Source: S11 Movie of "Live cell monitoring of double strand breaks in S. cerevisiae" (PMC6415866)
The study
The authors use fluorescently tagged repair and checkpoint proteins to follow DNA double-strand breaks (DSBs) in living budding yeast, and test whether Rad52 or microtubules affect how several breaks are arranged in the nucleus.

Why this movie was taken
It is one of a set of live recordings of cells with three breaks. Strain VE290 (wild type for RAD52) has three HO endonuclease cleavage sites, on three different chromosomes; galactose switches on HO. Filming was about 3 h after HO induction. The green signal is Ddc2-GFP, a checkpoint protein (the yeast homolog of ATRIP) that localizes to broken DNA; the caption does not say whether the GFP is the standard or the monomeric version. No other marker is mentioned. Spinning disk confocal z-stacks, 0.5 µm steps, probably shown as maximum projections. Single panel, 50 frames; the printed clock (read as min:s) runs from 00:00 to 08:10, about 10 s per frame. Scale bar 5 µm.

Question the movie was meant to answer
What do the number and positions of Ddc2-GFP foci do over several minutes in a cell with three DSBs?

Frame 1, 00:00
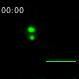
This is the nucleus of one budding yeast cell whose checkpoint is responding to broken chromosomes. About three hours earlier, galactose switched on HO endonuclease, which can cut one site on each of three chromosomes. In yeast generally, nucleases then resect the broken ends, RPA coats the exposed single strands, and Ddc2 binds RPA, bringing the kinase Mec1 that signals arrest. Many Ddc2 molecules gather along each resected end, so a single break can appear as a focus. Rad52, present here, acts on the same RPA-coated DNA to load Rad51 for repair. The experiment asks whether three breaks stay apart, meet or join in a shared focus, and for how long.

Resection and Ddc2 loading are already well advanced: Ddc2-GFP is concentrated in two sites about 1.4 µm apart, with only a faint haze between them that is probably unbound nucleoplasmic protein. One site is larger, brighter and slightly two-lobed, so two breaks probably lie together there while the third sits alone. Unequal resection, or an uncut or already repaired site, could also give two unequal foci. Because the image is probably a projection, breaks at different depths could overlap without touching; whether the lobes separate or travel together will help decide.

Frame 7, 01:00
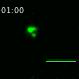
The large Ddc2 focus has opened into two linked parts, so the nucleus now shows three Ddc2-coated sites, matching the three HO cuts. The smaller part juts out at 00:20, folds back in by 00:30, then stands clear from 00:40 on, about 0.6 µm from its brighter partner. This strengthens the earlier reading that two breaks shared that focus, and it suggests that they are close neighbours rather than fused: a firmly merged repair centre should not loosen and close within 10 to 20 s. Two ends of one break, or cut sister chromatids, coming apart could look similar, and tumbling of a pair in projection could hide and reveal the gap.

The lone break also shifts, with some back-and-forth, from about 1.4 to 1.0 µm from the bright site. Such small, reversing steps fit tethered chromatin jiggling, probably combined with some nuclear rotation, better than steady pulling. Proximity alone does not show joining.

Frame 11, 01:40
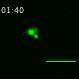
The three Ddc2-coated sites keep their number and much of their triangle but turn together. Between 01:10 and 01:40 all three sides of the triangle, including the one joining the two dimmer sites, swing the same way by about 25–35°, and each side ends within about 0.1 µm of its starting length. That is what rotation of the whole nucleus or its chromatin should do, and it is harder to explain by one site moving alone. Smaller independent movements are added: the nearer partner goes from about 0.75 to 0.85 µm from the bright site, while the lone break approaches to about 0.8 µm by 01:20–01:30, its signal running into the bright site's, then stands clear again at about 1.05 µm. This brief approach therefore did not produce a lasting shared focus. The partner's near disappearance at 01:30 and partial return at 01:40 probably reflect depth or overlap rather than Ddc2 unloading.

The bright site remains much brighter while its partner stands apart, so the earlier idea that two clustered breaks explained its brightness now looks incomplete. More extensive resection, or further unresolved ends, could account for the rest.

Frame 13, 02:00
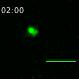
The three Ddc2-coated sites crowd into one lopsided cluster by 02:00, but this does not yet look like fusion into a single repair centre. Most of the change comes after 01:50, when the lone break still stands about 1.2 µm from the bright site, though much dimmer, and the nearer partner sits about 0.7 µm away. Ten seconds later a dim shoulder lies beside the bright site, with two weak bulges about 0.8 and 1.0 µm from its centre. These are probably the same two breaks, now nearer each other, although their identities can no longer be followed with confidence.

Such a fast step fits chromatin movement or tilting of the nucleus, which would line the sites up in projection. The lone break's dimming before it moves inward fits a change of depth better than sudden Ddc2 loss or completed repair. Lasting overlap and shared movement would favour a real association; the earlier approach at 01:20–01:30 came apart.

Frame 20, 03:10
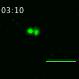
The crowded Ddc2-coated sites separate again, so the 02:00 cluster was not a lasting repair centre. A dimmer site is distinct from the bright one at 02:10, stays within about 0.7–0.9 µm of it through 03:00, then stands about 1.1 µm away at 03:10 with a clear gap. This slow loosening after a minute of close company fits confined chromatin motion, though nuclear tilt could also change the projected spacing.

The third break is harder to follow. At 02:20 the dimmer signal splits into a compact spot and a fainter shoulder; at 02:40–02:50 a faint tail instead extends from the opposite side of the bright site. By 03:10 only two main foci remain, but the smaller is elongated, with a dim extension. Two breaks may now lie together there, or the third may be hidden by the bright site. Two visible foci therefore do not show that a break has been repaired, and the changing shapes argue against one rigid three-break complex.

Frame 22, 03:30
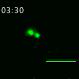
The Ddc2-coated sites stay apart but rearrange, and the smaller one changes most. At 03:20 it is stretched, with two weak bulges about 0.5 µm apart, and lies about 1.0 µm from the bright site. By 03:30 it is compact, with a brighter peak, about 1.2 µm away, and the line between the two has turned by roughly 15°.

The two bulges give some support to the earlier idea that two breaks lay together there, though the two ends of one break could look alike. Its total Ddc2 signal, relative to the bright site's, hardly changes as it compacts. This favours the same parts drawing together or lining up in depth, rather than new resection and Ddc2 loading or one break leaving for the other site. Departure is not excluded, because the bright site is now broader, with a dim shoulder on its far side and faint haze toward its neighbour. With two main foci still apart, nothing here shows the three breaks joining or being repaired.

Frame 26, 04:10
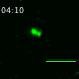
The Ddc2-coated sites first hold their spacing, then close up abruptly. From 03:30 to 04:00 the two main foci stay about 1.15–1.25 µm apart on a nearly steady axis, so the nucleus turns little in the image plane. The smaller focus dims at 03:50 and recovers at 04:00, too quickly to suggest loss and renewal of Ddc2 on resected DNA.

By 04:10 they are only about 0.85 µm apart, joined by a continuous band of Ddc2 signal. At 03:10, when they were about 1.0 µm apart, a dip still separated them. At the closer spacing the two blurred sites should largely overlap, so approach alone can account for most of the band, and it does not require the missing third break to lie between them. The dim shoulder beyond the bright site has also become less distinct, and that break's path cannot be followed. After the 02:00 cluster came apart, one joined frame does not establish a shared repair centre.

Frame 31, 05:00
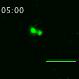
The continuous Ddc2 band of 04:10 does not mature into a shared repair centre: the two main sites narrow to a waist by 04:20, and by 04:50–05:00 are about 1.1 µm apart with only a dim link. They have thus spent about half a minute near 0.85–1.0 µm before returning close to their earlier spacing, which suggests confined chromatin wandering rather than capture. Their axis swings back and forth by up to about 15–20°, so nuclear rocking probably contributes, though independent site movement could do the same.

The third break still cannot be placed. No separate focus appears in the waist, and only faint signal returns on the far side of the bright site at 04:20–04:50. At 05:00 the bright site is more compact while the smaller one holds more of the signal and is slightly elongated, so the third break may lie there, but one frame cannot settle this. Its long absence as a separate focus means that a close pairing with one of the two main sites remains possible.

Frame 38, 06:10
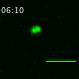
The two main Ddc2-coated sites draw together again, to about the closest spacing since the crowding after 02:00, but they still read as neighbours rather than one repair centre. They stand about 1.2 µm apart at 05:10, about 0.9–1.0 µm from 05:20 to 05:50, then reach about 0.85 µm at 06:00 and 0.7 µm at 06:10, where two lobes remain visible. During the last 20 s their axis also turns by roughly 30°, so nuclear rotation or tilt probably explains part of the closing, alongside local chromatin movement.

The smaller site, shrunken and dim at 05:20, is stretched by 05:50, and by 06:00–06:10 it holds about as much Ddc2 signal as its partner and is drawn out across the line between them. The bright site's share falls over the same frames. Such a shift suggests that part of the signal, perhaps the missing third break, now lies with the smaller site rather than the bright one. Overlap in depth could look similar, and new Ddc2 loading is unlikely so quickly.

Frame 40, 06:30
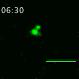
The enlarged Ddc2-coated site comes apart, so this close approach, like the earlier ones, did not end in a shared repair centre. At 06:20 the two main sites are about 0.8 µm apart with similar signal, but one is stretched over about 0.5 µm and looks like two parts side by side. At 06:30 one of those parts stays in place as a compact spot about 0.95 µm from its neighbour, joined by a narrow neck. The other part is gone from there.

Over the same 10 s the remaining site becomes larger and brighter, and a dim bulge juts from it, about 0.7–0.8 µm from its centre, restoring a rough triangle. The simplest reading is that two breaks had been lying together in the stretched site, and that one shifted about 0.6 µm and now lies beside or over the bright site. This supports the third break having been hidden rather than repaired. The line between the two main foci also turns by about 30°, but much of that probably comes from the stretched site splitting, so it is weak evidence for nuclear rotation. A stretched resected end could look similar, and one frame cannot decide.

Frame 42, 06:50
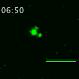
The break that had been hidden in the crowded Ddc2 signal now stands apart, so three Ddc2-coated sites are visible again. The dim bulge of 06:30 becomes a compact focus about 1.2 µm from the bright site at 06:40 and stays separate at about 1.1 µm at 06:50. This supports the earlier view that the third break was hidden by overlap or depth rather than repaired, although its identity was not followed continuously.

The other small site dims over the same 20 s while staying about 0.9–1.0 µm from the bright one. Movement in depth is a likelier cause than Ddc2 loss, but a continued decline would reopen that question. The bright site also sends out a short extension on its far side at 06:40, mostly gone by 06:50. A fourth part exceeds one focus per break, so it may be a separated end, a cut sister or stretched resected DNA, though it is clear in only one frame.

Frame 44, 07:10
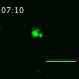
The three Ddc2-coated sites remain separate breaks in a tightening group, and the dim one now looks more like a shifting or stretched site than one losing its checkpoint protein. At 07:00 it is drawn out and linked to the bright site. By 07:10 its signal forms a low, broad arc beside that site, with a weak spot about 0.75 µm from its centre. It has not faded steadily since 06:50, which weakens the case for Ddc2 unloading or repair. Defocus, movement during the z-stack or extended resected DNA could each spread the signal this way, and some of the arc may be unbound nucleoplasmic Ddc2.

The compact site moves from about 1.1 to 1.2 and back to 1.0 µm from the bright one, now joined by a dim neck. Its axis turns less than 10°, while the dim site swings by 10–25° each way. Rigid rotation in the image plane therefore cannot explain this step. Independent chromatin motion probably contributes, although tilt remains possible.

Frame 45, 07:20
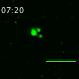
The three Ddc2-coated breaks spread apart again, so the tightening at 07:10 was another passing approach rather than the start of a shared repair centre. The site I described as shifting or stretched gathers into a compact, brighter focus about 0.9 µm from the bright one. This further weakens Ddc2 unloading or repair as the reason for its dimming. The other small site dims but moves out from about 1.0 to 1.25 µm, and the neck joining it to the bright site largely disappears. Opposite brightness changes within 10 s probably reflect tilt or separate shifts in depth.

Seen from the bright site, both partners swing the same way by about 15–25°. However, the bright site's centre shifts about 0.3 µm in the field while the small ones move only about 0.1–0.2 µm, so its own change could explain most of the swing and spreading without nuclear rotation. Part of that shift is a change of shape: the bright site is now drawn out, with a second lobe about 0.5 µm from its main mass, near one end of the former arc. It may therefore contain separated ends or more than one piece of resected DNA, rather than a single compact point.

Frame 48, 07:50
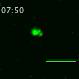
The three Ddc2-coated breaks draw back into a compact group, reversing the spread at 07:20, but still do not fuse. The small sites close on each other first, from about 1.0 to 0.5 µm apart by 07:40, and one runs into the bright site's signal at 07:30 as a blunt bulge. The farther one stays about 1.2–1.3 µm from the bright site until 07:40, then lies only about 0.9–1.0 µm away at 07:50.

In that last step the small sites hardly move in the field, while the bright site's centre shifts about 0.2 µm toward them as it broadens. This undoes only part of its earlier outward shift, and the broadening means that rearrangement inside the bright site, or overlap with its neighbour, may account for some of it. Independent wandering within confined chromatin still fits best, because the sites do not move as one body. Two small peaks about 0.6 µm apart remain visible beside it, so crowding or overlap in depth is likelier than a shared repair centre. The site that dimmed at 07:20 had brightened by 07:30, again favouring depth changes over Ddc2 unloading.

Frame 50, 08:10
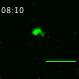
The far Ddc2-coated break leaves the 07:50 cluster again, so the last approach in the movie also fails to become a shared repair centre. It moves from about 0.9–1.0 to 1.2–1.3 µm from the bright site by 08:00, then holds roughly that distance while remaining dim. The nearer break probably stays beside the bright site, merging into a blunt corner about 0.6 µm from its centre. Unequal partner movement fits independent chromatin wandering, though tilt could contribute.

By 08:10 a thin, dim strand runs from that corner to the far break, which has a faint side prong. Stretched resected DNA carrying Ddc2 is possible, but movement during the z-stack could draw the same line.

Over eight minutes, these breaks repeatedly met and parted within about 1.4 µm, and changes in focus number mostly reflected overlap or depth. The two main foci never merged for long, and no clear repair was seen. The third break, however, was not a steadily separate focus between about 02:40 and 06:20, so it may have shared a focus with one neighbour or the other for minutes before it parted. One RAD52 cell cannot show whether Rad52 affects this.

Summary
In budding yeast generally, HO-cut ends are resected, RPA coats the exposed strands, and Ddc2 brings Mec1 there to signal arrest. Here, about three hours after HO induction, Ddc2-GFP is already concentrated at discrete sites, so loading began before filming. The movie shows those sites rearranging, with no evident new break forming.

Two unequal foci at 00:00 became three by 00:40, when a smaller part stood clear of the bright one. The sites then repeatedly approached and parted: they crowded at 02:00 and two main foci had separated by 03:10, joined in a band at 04:10 and parted by 05:00, and paired closely at 06:10. The third break was mostly hidden from about 02:40 to 06:20. At 06:20–06:40 one enlarged site came apart and three foci were clear again; they crowded at 07:50, and one had moved out by 08:00. Confined chromatin motion, with some nuclear rotation or tilt, probably explains most of this. The shared turn of all three sites at 01:10–01:40 is the best evidence for rotation. Neither fusion of all three breaks nor clear repair was seen.

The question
The movie answers this partly. The nucleus usually showed two or three resolvable Ddc2 foci, with extra bulges in some frames. The count changed within 10–20 s and in both directions: two at 00:00, three at 00:40, two main foci at 03:10 and 05:00, and three at 06:40–06:50 and 07:20. Measured from the bright site, the others stayed within about 1.4 µm. That is compatible with the confinement radius of about 1 µm reported for a single Ddc2-marked break three hours after induction (PMC12325611). The approaches of the main foci, including 02:00, 04:10, 06:10 and 07:50, all loosened within about a minute. The third break may have shared a focus for longer, perhaps with different neighbours in turn, before it reappeared. Thus close association was reversible here, but how long it lasted is not established. In other work Rad52 foci can fuse into larger ones (PMC7000754); Ddc2 alone cannot show whether the breaks here truly touched. Projection hides depth, and one marker cannot identify each break, so true contacts and the exact break number remain unresolved. One RAD52 cell cannot test Rad52's role.

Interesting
1. One site stays brighter than its partners through most of the movie, even when they stand apart, holding roughly twice the signal of either at 00:50 and three times at 07:10. It may be more resected or contain additional ends; at 07:20 it showed a second lobe. The inequality is clear, and near-saturation at its peak would hide some of it; its cause is uncertain. Three-dimensional intensity measurements in strains with single, locus-marked HO sites, alongside resection assays, would test this.

2. The site that held about half the Ddc2 signal at 06:00–06:20 looked like two parts. At 06:30 one part remained as a compact spot, while the bright site gained signal and a bulge. A break may have changed neighbours within 10 s, with moderate confidence because depth is unseen. Faster three-dimensional tracking with a different tag beside each HO site, and with spindle pole and nuclear envelope markers to remove whole-nucleus motion, would show whether breaks swap partners.

3. A fourth part appeared at 06:40, and a thin, pronged strand at 08:10. These might be separated ends, cut sisters or stretched resected DNA. Confidence is low, since movement during the z-stack could produce similar shapes. Faster stacks with differently tagged arrays flanking one cut, plus RPA, would test this.

